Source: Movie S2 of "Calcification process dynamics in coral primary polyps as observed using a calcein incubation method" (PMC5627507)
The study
The authors settle larvae of the coral Acropora digitifera (some colonies used were a cryptic relative, Acropora sp. 1) on glass with the peptide Hym-248, and film the live, algae-free primary polyps kept continuously in seawater containing 100 µM calcein.

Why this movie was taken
It shows a single confocal plane about 6 µm above the glass (label 6.02 um), in the outer to intermediate part of a polyp's base. Filming began 24 h after Hym-248 and 5 h after calcein was added. Calcein (green) does not cross cell membranes; it marks seawater-derived fluid, including pockets of subcalicoblastic medium (SCM, the fluid at the tissue-skeleton interface), and is built into calcium carbonate, which looks bright green. Coral tissue looks dark. One panel; the printed clock (h:min:s) runs from 0 to about 7 h; the frame interval for this movie is not certain. Scale bar 40 µm. The vertical green bar at the right is not explained.

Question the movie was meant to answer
How are the calcein-labelled areas distributed at this height, and how do they behave over time?

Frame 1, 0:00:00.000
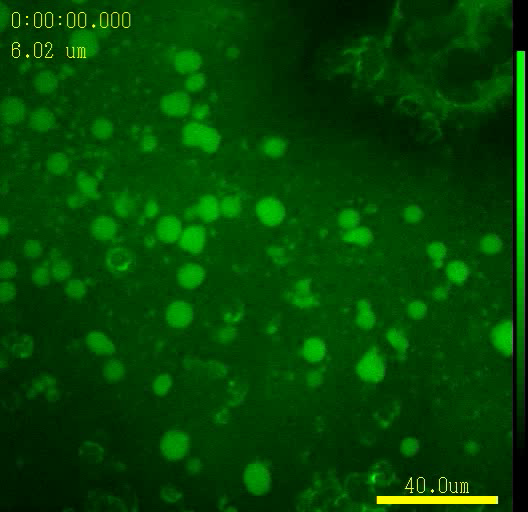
The base of this newly settled polyp is where the coral begins its skeleton. The calicoblastic cells of the basal epithelium face the glass and enclose a thin film of subcalicoblastic medium (SCM). In corals generally, these cells supply carbonate and pump calcium in and protons out, raising pH and saturation there until calcium carbonate precipitates. Calcein cannot cross membranes, so fluid that carries it must have come from seawater, either between cells or by vesicle uptake. The movie asks where that fluid lies 6 µm above the glass, and whether its compartments persist, move, merge or give rise to mineral.

After five hours in calcein, the tissue already holds dozens of separate labelled compartments, mostly rounded, evenly filled and about 5–10 µm across. Their smooth outlines and uniform filling suggest fluid enclosed by membrane or tissue, probably SCM pockets or large vesicles; one plane cannot show whether they connect below. Some touch or are lobed, which could reflect merging, splitting or simple crowding. Smaller specks could be vesicles. The rim-labelled and mottled bodies, and a lacy network bordering a dark, pocket-poor zone in one corner, may instead be young mineral: in another coral, calcein stains crystals more brightly than SCM and leaves calicoblastic cells unlabelled (PMC3103511). Here they are still dim, and one frame cannot show whether they are growing.

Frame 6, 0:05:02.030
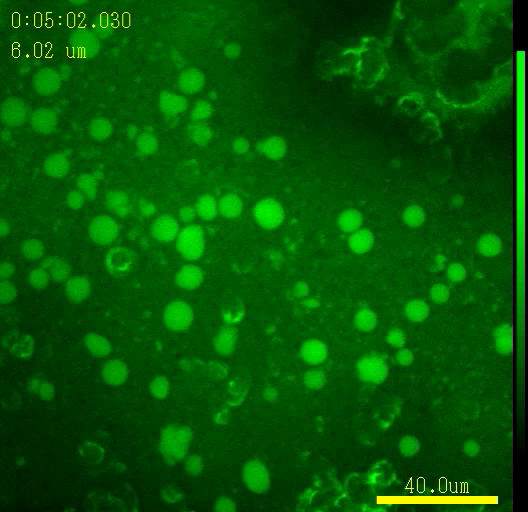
The labelled compartments are being reshaped within five minutes, which supports deformable, fluid-filled spaces rather than rigid mineral. Several irregular ones have rounded up: a teardrop-shaped pocket beside a round neighbour is now nearly spherical, and a lobed one nearby is now a single disc. Others went the opposite way, with a smooth round pocket near the lower edge becoming scalloped. Surrounding cells may be squeezing these pockets, or smaller compartments may be joining or leaving them.

The large bilobed pocket has given way to a smaller, dimmer profile, and one elongated body is now two separate rounded ones. Fission or emptying could explain this, but so could movement through the plane, and the gap is too long to follow each step. Many pockets and the thick-rimmed body stayed put, so remodelling is local. Brightness and sharpness rose generally, including in the lacy network; a focus change could contribute, so this alone does not show calcein uptake. No clear crystal has appeared.

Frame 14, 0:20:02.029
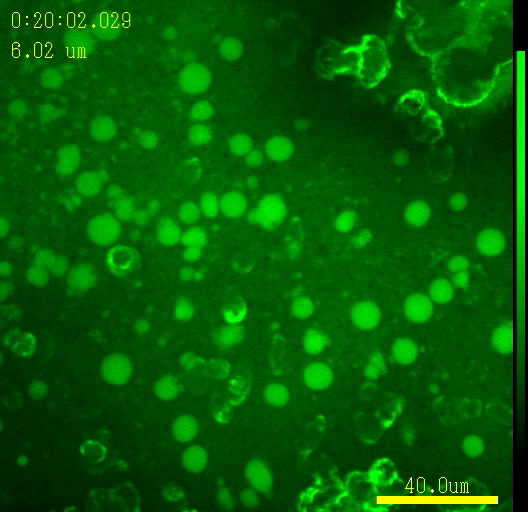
Individual pockets are filling and emptying out of step with each other. Several swelled progressively while staying smooth and round; one near the centre went from about 5 to 8 µm across, which suggests fluid is being added. Others held their size, became lobed, then dropped within about five minutes to a small remnant or cluster. One of a touching pair broke up first, and its partner shrank later. The pocket that scalloped near the lower edge collapsed and a smooth sphere then enlarged there, so its scalloping now looks like the start of discharge rather than simple squeezing.

Slow filling and quicker loss fit vesicles fusing into a pocket that then fragments or releases fluid, perhaps toward the SCM. Cell contraction could drive the loss, but one plane cannot show where fluid goes or exclude vertical movement.

Rim-labelled bodies and the corner network stayed in place and sharpened, unlike the pockets. They may be dye-coated cells or early mineral surfaces; partial refocusing prevents reading this as deposition.

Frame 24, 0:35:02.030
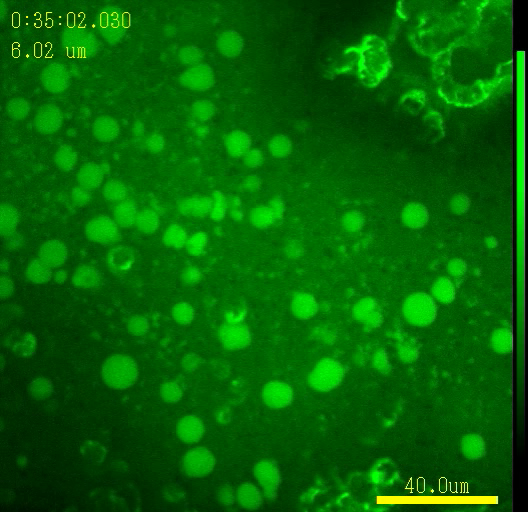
The pockets are repeating a cycle of slow filling and abrupt break-up, each on its own schedule. In the chain of touching pockets, the largest swelled steadily from about 9 to 11 µm across while staying round, roughly a 70% gain in volume if spherical. Its neighbours went the other way: one sphere elongated, grew a knobbly tail, then became a ragged cluster, while another budded and turned lobed. A large pocket farther out kept its size, flattened slightly, then left only a small remnant within five minutes.

The shrinking lobes did not brighten, so calcein probably leaves with the fluid; withdrawing water alone should concentrate it. Fragmentation into vesicles or release toward the SCM would both fit, though the destination is unseen. Neighbours changing oppositely argue against focus as the main cause.

Many rim-labelled bodies dimmed together by 0:25, suggesting their earlier sharpening was largely focal. The corner network did not follow them: one of its bodies filled in and its curved wall gained a second, inner rim. It may therefore be skeleton building in calcein, although an uneven focus change remains possible.

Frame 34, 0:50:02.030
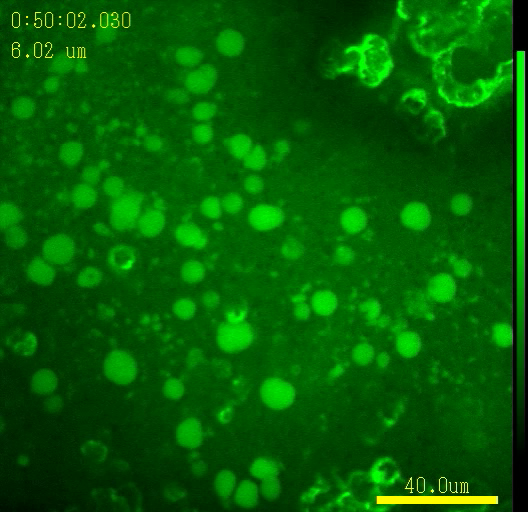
The pockets are now visibly recycling: fragments from one break-up become, or are replaced by, the next pocket. The largest pocket in the chain held its size for about five minutes, turned lobed and shrank, then left only a dim haze, while its neighbour widened from about 8 to 9 µm. Another large pocket elongated, scalloped and vanished in the same order, so scalloping again precedes loss.

Nearby, the ragged cluster left by an earlier collapse rounded up into a smooth 8 µm sphere as the specks beside it thinned out, which suggests vesicles fusing. Near the centre, one sphere fragmented as the faint pocket touching it became a full sphere within five minutes. Direct fluid transfer is possible, but so is that pocket rising into the plane. Filling is therefore not always slow, as I suggested earlier.

The corner network kept its outline but its walls thickened inward, and its intensely labelled area grew by about half while the pockets became no brighter. That fits calcein being built into skeleton there, although some refocusing could add to it.

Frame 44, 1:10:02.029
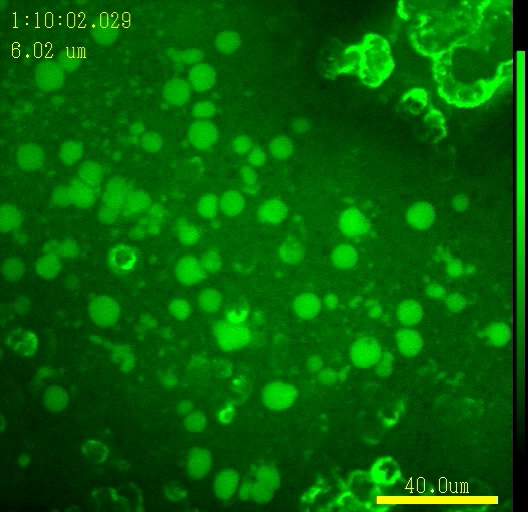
Pockets keep turning over, and much of their fluid seems to be recycled locally. In the centre, a 9 µm sphere collapsed within five minutes to an irregular remnant while the small pocket beside it enlarged from about 5 to 7 µm, then more slowly to 9 µm. An 11 µm oval nearby broke into a ragged cluster that rebuilt a 9 µm body at the same spot within ten minutes. The large touching pair farther out fragmented into specks that regathered as lobed pockets.

Such rapid reassembly suggests vesicles dividing and fusing again, which weakens my idea that each break-up discharges fluid toward the SCM. Some may still leave, since another large pocket left only a tailed remnant, but vertical movement remains possible.

Other pockets swelled smoothly, one from about 8 to 9 µm. The corner network, in contrast, stays in place and gains label: its curved wall filled in between its two rims and its intensely labelled area grew by about 60% while pocket brightness did not change. This is probably calcium carbonate taking up calcein; in another coral, crystals stain more brightly than SCM (PMC3103511).

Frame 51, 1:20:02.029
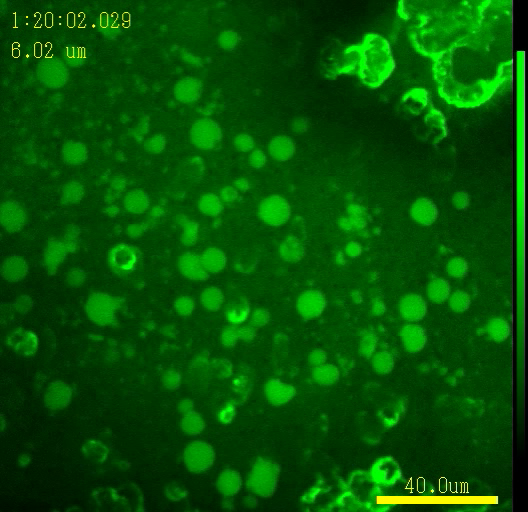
Break-up is outpacing local rebuilding in part of the field, while pockets elsewhere keep filling. Near the centre, a 9–10 µm pocket with a ragged fringe fragmented within five minutes while the sphere beside it enlarged slightly. That sphere then shrank to about 5 µm, roughly a fifth of its volume if spherical, with few specks around it. The first pocket's fragments are still clustered, so the rapid reassembly I described earlier is not universal. Some fluid probably dispersed or left this plane; release into SCM is possible but unseen.

Filling looks steadier. Three small bodies farther out rounded up and grew to about 7 µm over ten minutes as nearby specks thinned, and a lobed cluster near the lower edge consolidated into one blocky body. Both fit vesicle fusion. One large smooth pocket toward the left has just become scalloped, which in earlier cycles preceded collapse.

The corner network and most rim-labelled bodies held their form; ten minutes is too short for further thickening to show.

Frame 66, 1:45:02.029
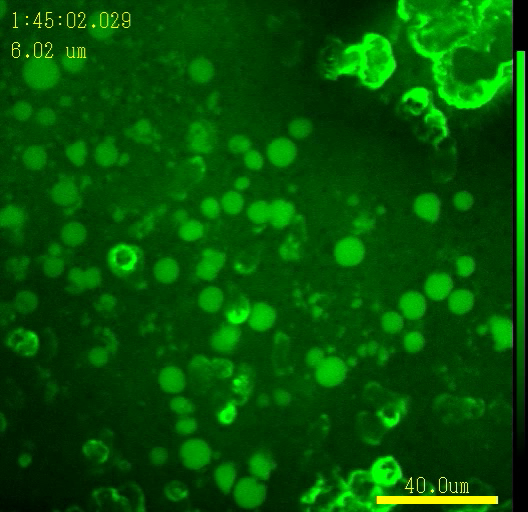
Pockets again fill steadily while others fall apart, and in some touching pairs one grows as the other shrinks. One small pocket right of centre stayed round while swelling from about 5 to 9.5 µm across, roughly sevenfold in volume if spherical. Because its brightness held up, calcein probably entered with the fluid, as expected for vesicle fusion; water entry alone should dilute the dye. Nearby, a 9 µm sphere turned ragged within ten minutes, then dispersed into specks that thinned without rebuilding.

The large scalloped pocket toward the left vanished within ten minutes, so scalloping again foretold loss. A 10 µm sphere beside a small companion became two similar lobes, which suggests fluid transfer or fission. Near the lower edge, the blocky body shrank to a ragged remnant as an adjoining sphere grew to about 10 µm, so its consolidation was temporary. Vertical movement could contribute to these exchanges.

The corner network thickened without moving. Its intensely labelled area grew by almost 30% and its lower edge moved outward by half to one micrometre, while the thick-rimmed body widened from about 10 to 11 µm. Pockets dimmed slightly, so brightness gain does not explain this; mineral deposition probably does.

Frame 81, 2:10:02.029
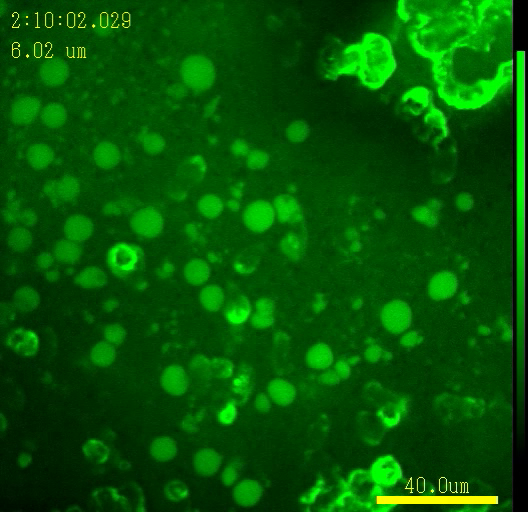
Pockets keep filling gradually and emptying abruptly, and a few large spheres now hold fluid once spread over more numerous, smaller ones. In the outer chain, one pocket grew from about 7 to 10 µm as its neighbour vanished; two others stayed or became large and smooth, then were lost within five minutes. In a touching pair, the small companion swelled to about 9 µm as its large partner shrank and fragmented. Fluid transfer or vesicle fusion would explain both.

Transfer cannot explain every loss. The isolated 10 µm sphere right of centre was nearly smooth at 1:50, but only small fragments remained at 1:55, with no rebuilding since and no neighbour large enough to have taken its contents. Dispersal as vesicles, release or movement out of plane remain possible. Scalloping is therefore not always caught before collapse, as my earlier notes implied; it may be brief.

Another pocket swelled smoothly from about 8 to 11 µm without dimming, so calcein probably entered with fluid. The corner network gained about a quarter in intensely labelled area and the thick-rimmed body's dark core began to fill, with pocket brightness unchanged, so calcein is probably still being built into mineral there.

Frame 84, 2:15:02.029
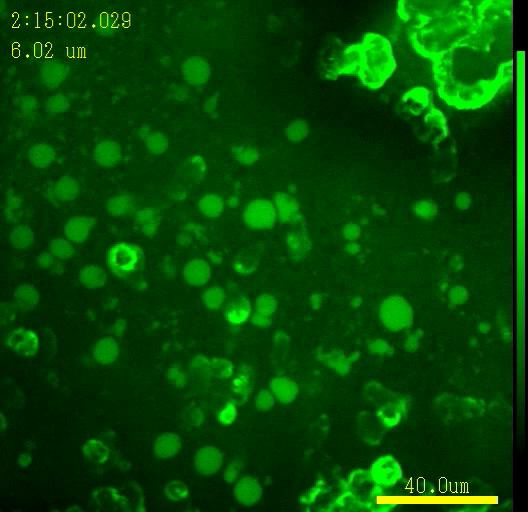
Pockets are emptying in several places at once while nearby small bodies fuse or fill, and the numbers suggest that direct transfer moves only part of the fluid. On the right, a nearly smooth 10 µm sphere was lost within five minutes, leaving specks, as the small body beside it became a 6–7 µm sphere. If spherical, that neighbour holds only about a third of the lost volume, so the rest probably dispersed as vesicles, was released, or left this plane.

A 9 µm sphere with small companions became one branching, ragged cluster, and a 10–11 µm pocket left of centre fragmented similarly. Meanwhile, a three-lobed cluster consolidated into one smooth oval, and two faint bodies below it rounded up, both consistent with vesicle fusion.

One outer pocket shrank from about 11 to 9 µm while staying round, so not every loss passes through visible fragmentation, although vertical movement could produce the same profile. The corner network stayed fixed; five minutes is too short for thickening to show, and the whole field dimmed slightly.

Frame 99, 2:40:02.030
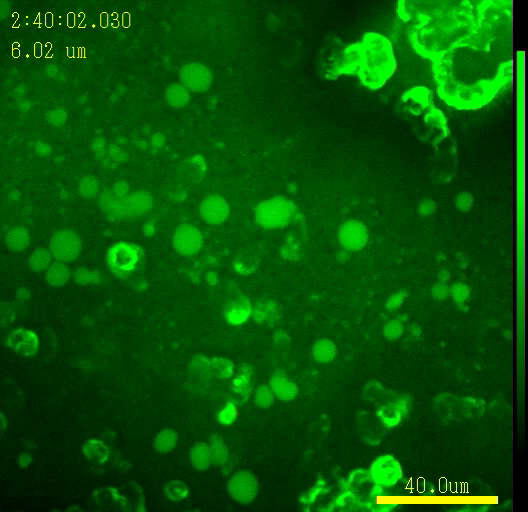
Pockets continue to fill, break up and re-form, but losses now outrun replacement: roughly a fifth fewer can be counted than 25 minutes ago. Some still recover. Left of the large central pair, a sphere turned angular at 2:25, rounded up smaller, then swelled to about 9–10 µm, so scalloping does not always foretell collapse, as my earlier notes implied.

Break-up also need not be abrupt: the 11 µm sphere on the right lost its volume in steps over about 15 minutes, leaving fragments and a small spindle. The branching cluster dispersed into wisps, then a new pocket appeared about 5 µm away and grew to 8 µm in ten minutes. Vesicles regrouping could explain this, but so could a pocket rising into the plane.

In the central pair, the larger pocket shrank as its neighbour enlarged; the two then became one blocky 13 × 10 µm body, strongly suggesting transfer followed by fusion. Another pocket filled steadily from about 6 to 9–10 µm. The corner network kept thickening slowly in place, so its labelled area rises as the number of pockets falls; nothing seen here links the two.

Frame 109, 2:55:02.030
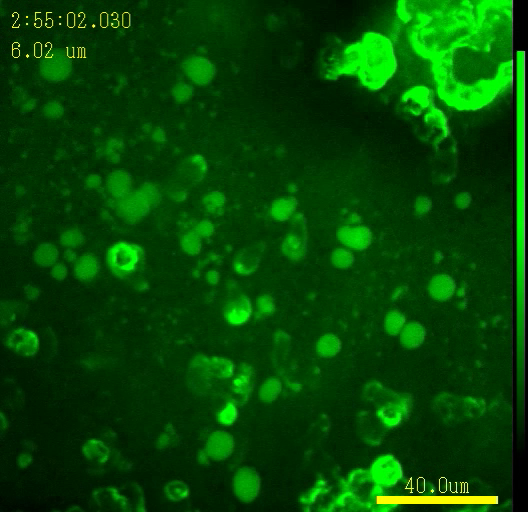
Pockets keep recycling fluid, and even fusion gives no lasting compartment: the blocky 13 × 10 µm body scalloped, then shrank in steps to a smooth oval of about 8 µm. Two 10 µm neighbours to its left broke up in turn. The upper fragmented by 2:50 and partly rounded up again, while the lower stayed whole until 2:50, then became two smaller bodies by 2:55. These could hold over half its volume if spherical, favouring fission with some loss over complete discharge.

On the right, one pocket grew from about 5–6 to 9 µm as its neighbour fragmented. That gain exceeds the neighbour's estimated volume, so vesicles from elsewhere probably contributed, although vertical movement remains possible. Near the lower edge, a touching pair became one 9–10 µm sphere with a small bud, consistent with transfer or fusion.

An elongated rim-labelled body right of centre became clearer. A similar outline lay there at 0:10–0:20, so it is probably a fixed structure, perhaps a crystal, rather than a moving cell. The corner network also brightened abruptly in the last five minutes, too fast for growth, so a small focus change probably contributed to both.

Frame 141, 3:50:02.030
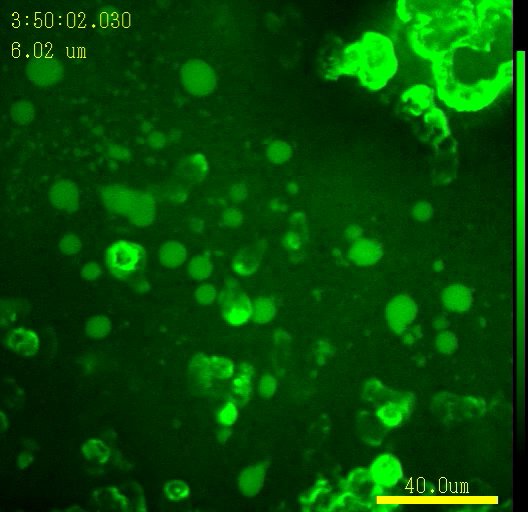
Neighbouring pockets are trading volume, and the exchange can reverse. In the touching pair on the right, one pocket dwindled to a bud by 3:05, regrew to about 8 µm as its partner shrank, then fragmented as that partner swelled to 10 × 12 µm. Direct transfer is possible, but so is repeated break-up into vesicles that refuse with whichever pocket is intact; opposite changes in neighbours make focus a poor explanation. Farther out on the right, a 10 µm sphere became a ragged cluster that dwindled while the pocket beside it grew to about 9 µm.

Fusion can give a lasting compartment, contrary to my last note: an outer touching pair became one smooth sphere by 3:15, which kept swelling to about 12 µm. The merged body left of centre instead dispersed, then a similar elongated one formed there within about 30 minutes. A lower pocket shrank over 20 minutes with no neighbour gaining, so some fluid leaves this plane.

The corner network grew outward by about half a micrometre along its lower edge in these 55 minutes, and the thick-rimmed body widened slightly as its core filled. Pockets did not brighten, so slow mineral deposition is the likelier cause.

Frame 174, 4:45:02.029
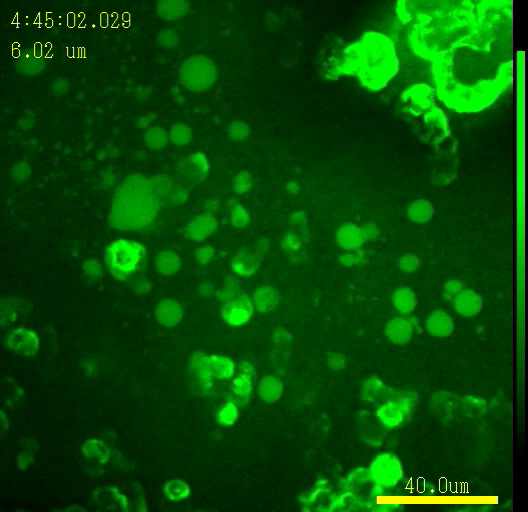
The pockets can break up and rebuild into larger compartments. The elongated body left of centre became ragged by 4:00 and a branching cluster by 4:05, but regathered by 4:15 into a blocky mass. This had smoothed by 4:45 into the largest pocket so far, about 16 × 18 µm, still with a dim lobe beside it. Its brightness held up, so calcein-rich vesicles or pockets probably fused, although some of the body may have moved up or down into the plane.

Opposite exchange, which my last note emphasised, is not the rule: two touching pockets to its right swelled together to about 8–9 µm, scalloped together by 4:35 and were remnants by 4:45. Shared squeezing by surrounding tissue is possible. A pocket between them and the large body grew meanwhile, perhaps taking some fluid.

On the right, one pocket turned ragged by 4:35 and was round again ten minutes later. The lower teardrop pocket dwindled without any obvious recipient. The fixed bodies grew instead: the corner network's lower edge advanced by nearly half a micrometre, the thick-rimmed body reached about 13 µm, and a cluster of rim-labelled bodies below centre became more solid. All stayed in place, as expected of mineral.

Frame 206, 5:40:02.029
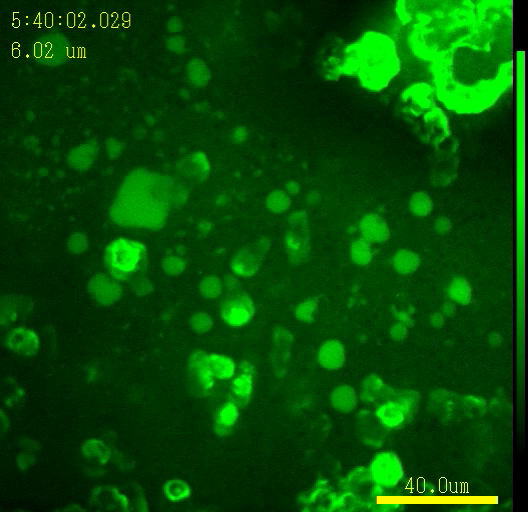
Pockets keep turning over fluid, but the largest fused one has survived. Left of centre, it turned ragged, pushed out a bud and took it back, and after 55 minutes is still an 18–20 µm blocky body. The dim lobe beside it remains separate, at about two-thirds of its brightness, so that lobe has not fused. The body's flattened sides suggest neighbouring tissue presses on it. Size may slow loss but does not guarantee survival: the outer merged pocket I called lasting shrank from about 11 to 8 µm in one five-minute step after 5:15, staying smooth.

On the right, one sphere broke into a ring of small vesicles by 5:00, then rebuilt to 9 µm by 5:30 as the pocket above dwindled to a spindle and fragments. It broke up again by 5:40, so reassembled fluid is not held long. The sphere beside it scalloped at 5:20 and was gone by 5:30. Lower down, an isolated pocket filled smoothly from about 6 to 9 µm, roughly fourfold in volume if spherical, without dimming, again favouring entry of calcein-rich vesicles.

The corner network and thick-rimmed body kept thickening in place while pocket brightness was unchanged, consistent with continuing calcification.

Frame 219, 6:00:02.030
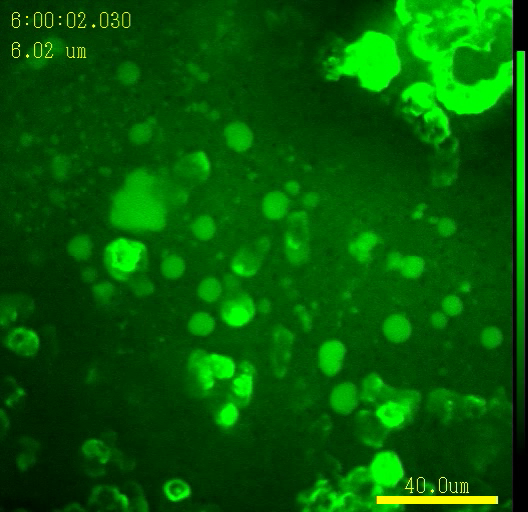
Pockets keep breaking up and refilling, and one site on the right appears to be running repeated cycles. The branching cluster left there at 5:40 gathered into a smooth 7 µm sphere within five minutes, then swelled more slowly to about 9 µm by 6:00. This fits quick fusion of the local vesicles, then slower addition of fluid from elsewhere. My remark that reassembled fluid is not held long was too general.

Other pockets took different routes. The upper right sphere collapsed within five minutes to a ragged remnant, while the touching pair below became a lobed chain before shrinking. The pocket beside them drew out into a large and a small body joined by a neck, which looks like fission. Farther right, a sphere was lost as its small neighbour grew from about 4 to 7 µm, less than half the lost volume if spherical.

A pocket above centre swelled smoothly from about 5 to 9 µm, and its brightness above the rising field-wide haze held steady. The large blocky pocket survived with a narrower top. The corner network stayed fixed; the haze hides whether it thickened further.

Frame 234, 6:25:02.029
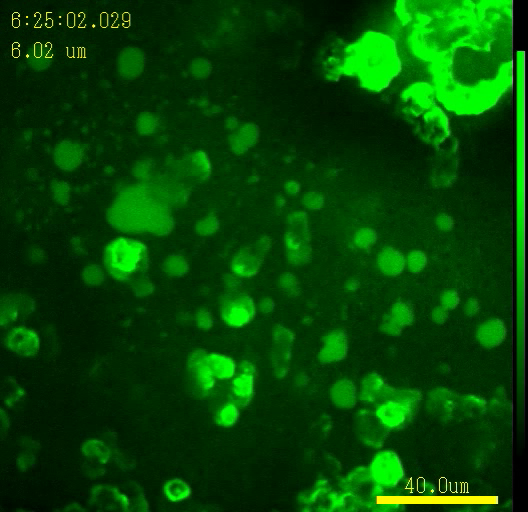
The outer pockets are mostly filling while several central ones break up, so labelled fluid is again being redistributed. The recycling site on the right held its 9–10 µm sphere for about fifteen minutes, was notched by 6:20 and is now a ragged cluster, so a new cycle may be starting.

The necked pocket above it separated by 6:05, supporting fission, but its smaller half then grew from about 5–6 to 9 µm. The pair's combined volume also rose, so vesicles from elsewhere probably contributed, unless the bodies moved vertically. Nearby, a ragged body condensed into a smooth 7 µm sphere.

In the centre, two neighbouring 8 µm spheres broke up in turn, leaving little behind. An outer right sphere meanwhile swelled from 7 to about 9 µm, as did one at upper left.

The large pocket spread into a low body about 22 × 16 µm, its top perhaps pinching off as the dim body above it. The corner network stayed in place and was slightly larger at 6:20 than at 6:00 under equal haze, so it may still be growing slowly.

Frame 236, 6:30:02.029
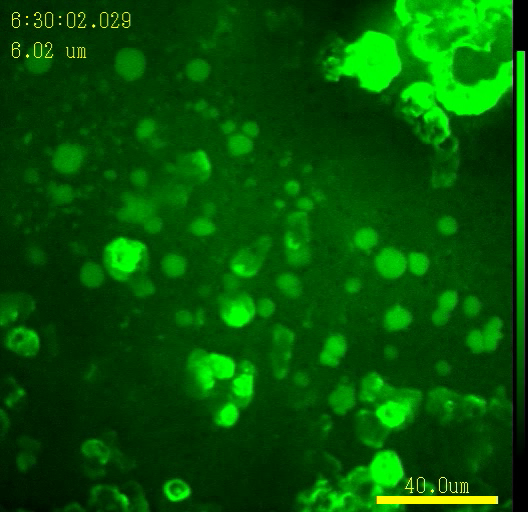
The largest pocket has collapsed within five minutes, after persisting for more than 100 minutes, so fusion built a long-lived but not permanent store. Its 22 × 16 µm profile is now a dim, ragged patch about 12 µm across with a new 6 µm sphere at its edge. That sphere could hold only a small fraction of the lost fluid. The thick-rimmed body next to it is unchanged, arguing against a focus shift. Most of the contents probably dispersed as vesicles, drained toward the SCM or moved out of plane. The surrounding tissue looks hazier, perhaps from dispersed calcein, but the haze is too widespread to assign to this pocket.

Above centre, an oval pocket split into two smooth bodies of about 8 and 5 µm, favouring fission. At the recycling site, the ragged cluster regathered into a body of about 8–9 µm, while the outer right 10 µm sphere became lobed and a lower sphere scalloped. The corner network stayed fixed; five minutes is too short for further thickening to show.

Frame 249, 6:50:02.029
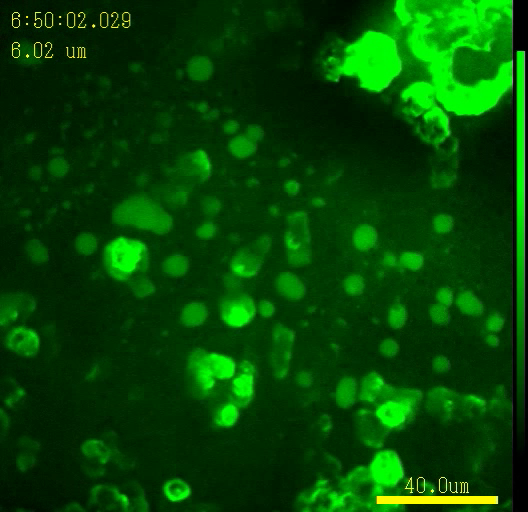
The large central pocket has rebuilt itself, so much of the fluid I thought had dispersed or drained at 6:30 was probably still nearby. Its ragged patch became a branching cluster by 6:35, engulfed or merged with the small sphere beside it by 6:40, and smoothed into a 20 × 12 µm body by 6:50. This favours break-up into vesicles that fuse again, although return from another plane is possible. The general haze persisted until 6:45 and then cleared everywhere, so it probably did not come from this pocket.

Other losses were not repaired. On the right, a 10 µm sphere turned ragged and fragmented, leaving a small remnant while its neighbour gained little. Below it, a two-lobed pocket rounded into one body, then was reduced to specks by 6:45. Upper-left spheres also vanished or shrank.

Meanwhile, several pockets filled smoothly, one below centre growing from about 5 to 9 µm. The corner network stayed fixed; much of it is now too bright to show added label, so any growth over these twenty minutes is hidden.

